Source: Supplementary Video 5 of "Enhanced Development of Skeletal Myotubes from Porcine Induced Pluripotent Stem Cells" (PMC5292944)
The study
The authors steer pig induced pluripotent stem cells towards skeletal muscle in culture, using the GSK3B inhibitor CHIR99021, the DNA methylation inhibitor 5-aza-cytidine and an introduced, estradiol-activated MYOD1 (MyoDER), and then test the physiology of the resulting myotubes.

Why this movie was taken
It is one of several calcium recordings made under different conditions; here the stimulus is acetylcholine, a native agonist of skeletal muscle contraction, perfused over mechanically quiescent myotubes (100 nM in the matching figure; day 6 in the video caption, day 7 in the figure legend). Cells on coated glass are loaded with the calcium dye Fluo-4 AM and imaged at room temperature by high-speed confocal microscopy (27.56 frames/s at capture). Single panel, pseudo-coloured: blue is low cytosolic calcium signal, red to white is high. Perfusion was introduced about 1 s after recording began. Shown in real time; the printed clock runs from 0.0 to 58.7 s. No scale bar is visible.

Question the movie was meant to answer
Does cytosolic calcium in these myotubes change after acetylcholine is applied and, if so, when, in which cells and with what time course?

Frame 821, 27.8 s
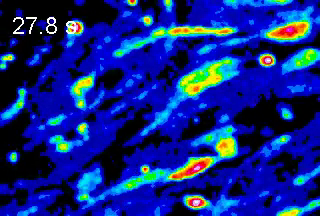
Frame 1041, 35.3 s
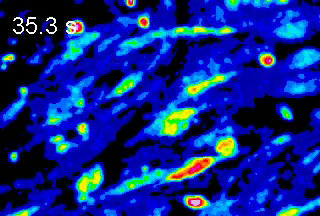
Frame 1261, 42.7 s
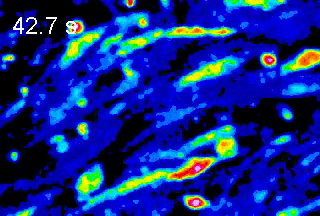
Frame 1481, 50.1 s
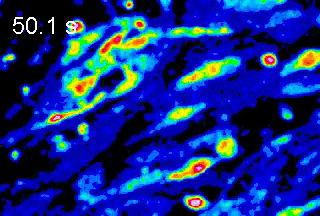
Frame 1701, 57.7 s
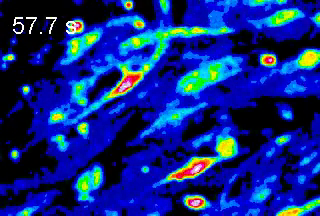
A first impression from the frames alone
The left cluster draws its surroundings in from several sides and does not let them return, like a local contracture. Seen: the left-margin body drifts right and slightly up, the body near the long thin upper myotube drifts left and down by roughly 2% of field width, and the top-edge body drifts slightly left and down. Most of this happens after about 28 s. The large rounded body and the bright body below it stay put. Movement from different sides towards one area cannot be stage drift. The earlier notes reported jogs after calcium rises; the new point is that the displacement accumulates and persists between beats. Established: twitches normally relax once calcium is cleared. Inference: raised resting calcium, summed firing or slipping attachments may leave residual shortening. The thin myotube's swelling and far tip both shift the same way, so that cell may be towed by its neighbours rather than shortening.

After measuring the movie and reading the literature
Beating muscle cells pull surroundings in and hold
In one acetylcholine movie, 7 of 19 tracked spots, all on the side of a patch of beating pig muscle cells, shifted by about 1-3% of the picture width and had not moved back when filming ended, but the cells were never seen at rest, so lasting shortening is not proven.

Untested first: this movie contains no relaxation, washout, myosin block or matched unstimulated culture, so it cannot show that the tissue would stay shortened at rest, or why.

What is seen is real movement. Of 19 usable features, 7 shifted over 2 pixels by the end, 2 moved 1-2 pixels and 10 moved less than 1. The largest shift is 8.6 pixels in a 320-pixel field; the left-margin body moved 4.5. Five movers are firm, one of them clipped by the frame edge; two are weak. Static bodies beside movers rule out stage drift: a uniform shift explains 2% of the squared motion.

Movement points broadly at the left cluster. When each mover is tested against a centre fitted without it, 9 of 11 features moving over 1 pixel point inward and 2 point away (p=0.001). In the stricter set of 7, only 4 pass (p=0.009), and the centre moves by tens of pixels with the set. "Drawn in from several sides" stands; a precise focus does not.

The timing suits muscle. Most displacement starts near 28 s with the cluster's calcium rise and flattens near 51 s; two lower-left features creep earlier. Four of five markers follow the beats; the top-edge body does not. A lone flash at 16.7 s produced a jerk of the lower-left body that recoiled within a second. Later, recoil per beat fell in 4 of 5 markers, to nearly nothing in two, though the dim feature still recoils 0.45 pixel; the top-edge body showed none throughout.

Raised calcium offers an ordinary cause: the cluster's floor stays about twice its starting index, on a colour scale and not a concentration. But models driven by calcium fit no better than a simple S-curve in time, in 5 of 5 markers, so sustained contraction is an inference. Slipping or yielding attachments remain a serious rival.

The towing idea weakens. While the thin left myotube was silent for about 8 s, a feature beside it kept moving, but its own swelling and tip did not advance. It held, without returning.

Other movies are mixed. Caffeine leaves 2 of 6 chosen bodies displaced, with 3 tracks unusable; field stimulation moves 1 of 21 over 2 pixels; spontaneous calcium 0 of 9. Spontaneous phase-contrast shows long shifts that come back.

Figure 5 and Supplementary Figure 8 plot calcium only; the text mentions contraction-linked detachment. The nearest paper opened, PMC4672046, reports acetylcholine calcium rises and twitch-driven detachment in human myotubes. What remains new is a measured retained shift in one movie: a known kind of event.

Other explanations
(1) Slipping, peeling or plastic yielding of attachments as the main cause: about 33%. For: falling recoil in 4 of 5 markers at similar calcium drops, the thin myotube not going back over about 8 silent seconds, and the paper's report of partial detachment. Against: no abrupt release seen; a perfect non-leaky ratchet fits worse than the best leaky model in 5 of 5. Stiffening of a taut sheet would also lower recoil. Not separable without relaxation.
(2) Whole-field drift, zoom or focus: under 3%; 10 of 19 features moved under 1 px beside movers. Body widths show no common change, only the dimmest broaden.
(3) Brightness changes pulling the tracks: under 5% for the left-margin and lower-left bodies; possible for L2.
(4) Perfusion flow: about 4%; opposed directions, late onset and beat-following argue against.

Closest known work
Nearest: PMC4672046 (opened, passages): human stem-cell myotubes; 100 uM acetylcholine raises calcium, carbachol depolarizes, and mature myotubes tend to detach through twitching. Same: nicotinic calcium rise and twitch-driven loss of anchorage. Differs: pig cells, stated 100 nM; no seconds-scale displacement map in the passages read. What is left as new is only the measured convergent, retained shift with declining recoil in one movie.
PMC5292944 (source, opened): calcium and partial detachment, no tracking.
PMC11047953 (opened, passages): forceful contraction of iPSC muscle raises detachment risk, over days to weeks.
PMC4924097 (opened, passages): delamination from synthetic substrates after about a week.
PMC7712960 (opened, passages): contraction by pixel difference and cantilever under electrical stimulation.
PMC3534077 (opened; search words for relaxation, contracture, detachment absent). PMC6166488 (opened; equine iPSC myotubes, nothing on this).
PMC4868984 (abstract only): caffeine and high-potassium tension.
Acetylcholine contracture and summation are established knowledge; my searches returned no paper on them in myotubes that I opened.

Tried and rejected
Block-matching of pseudo-coloured texture: newly lit cells give false vectors. Uniform, similarity and affine motion as full explanations. My first convergence count, circular, replaced by a held-out test. My first model claim (8-16 s integrator) withdrawn as evidence: time alone fits as well. Single-lull comparison replaced by all 19 cluster beats, since it chose two lulls and the dim feature recoiled more in the late one (1.4 against 1.1 px). My first beat-lag null searched fewer lags than the observed value; redone with equal lags. Towing of the silent thin myotube: not supported by its own position. Its dim resting swelling could not be located reliably. Upper-myotube shift left by about 3-5 px: brightness varies, not claimed.

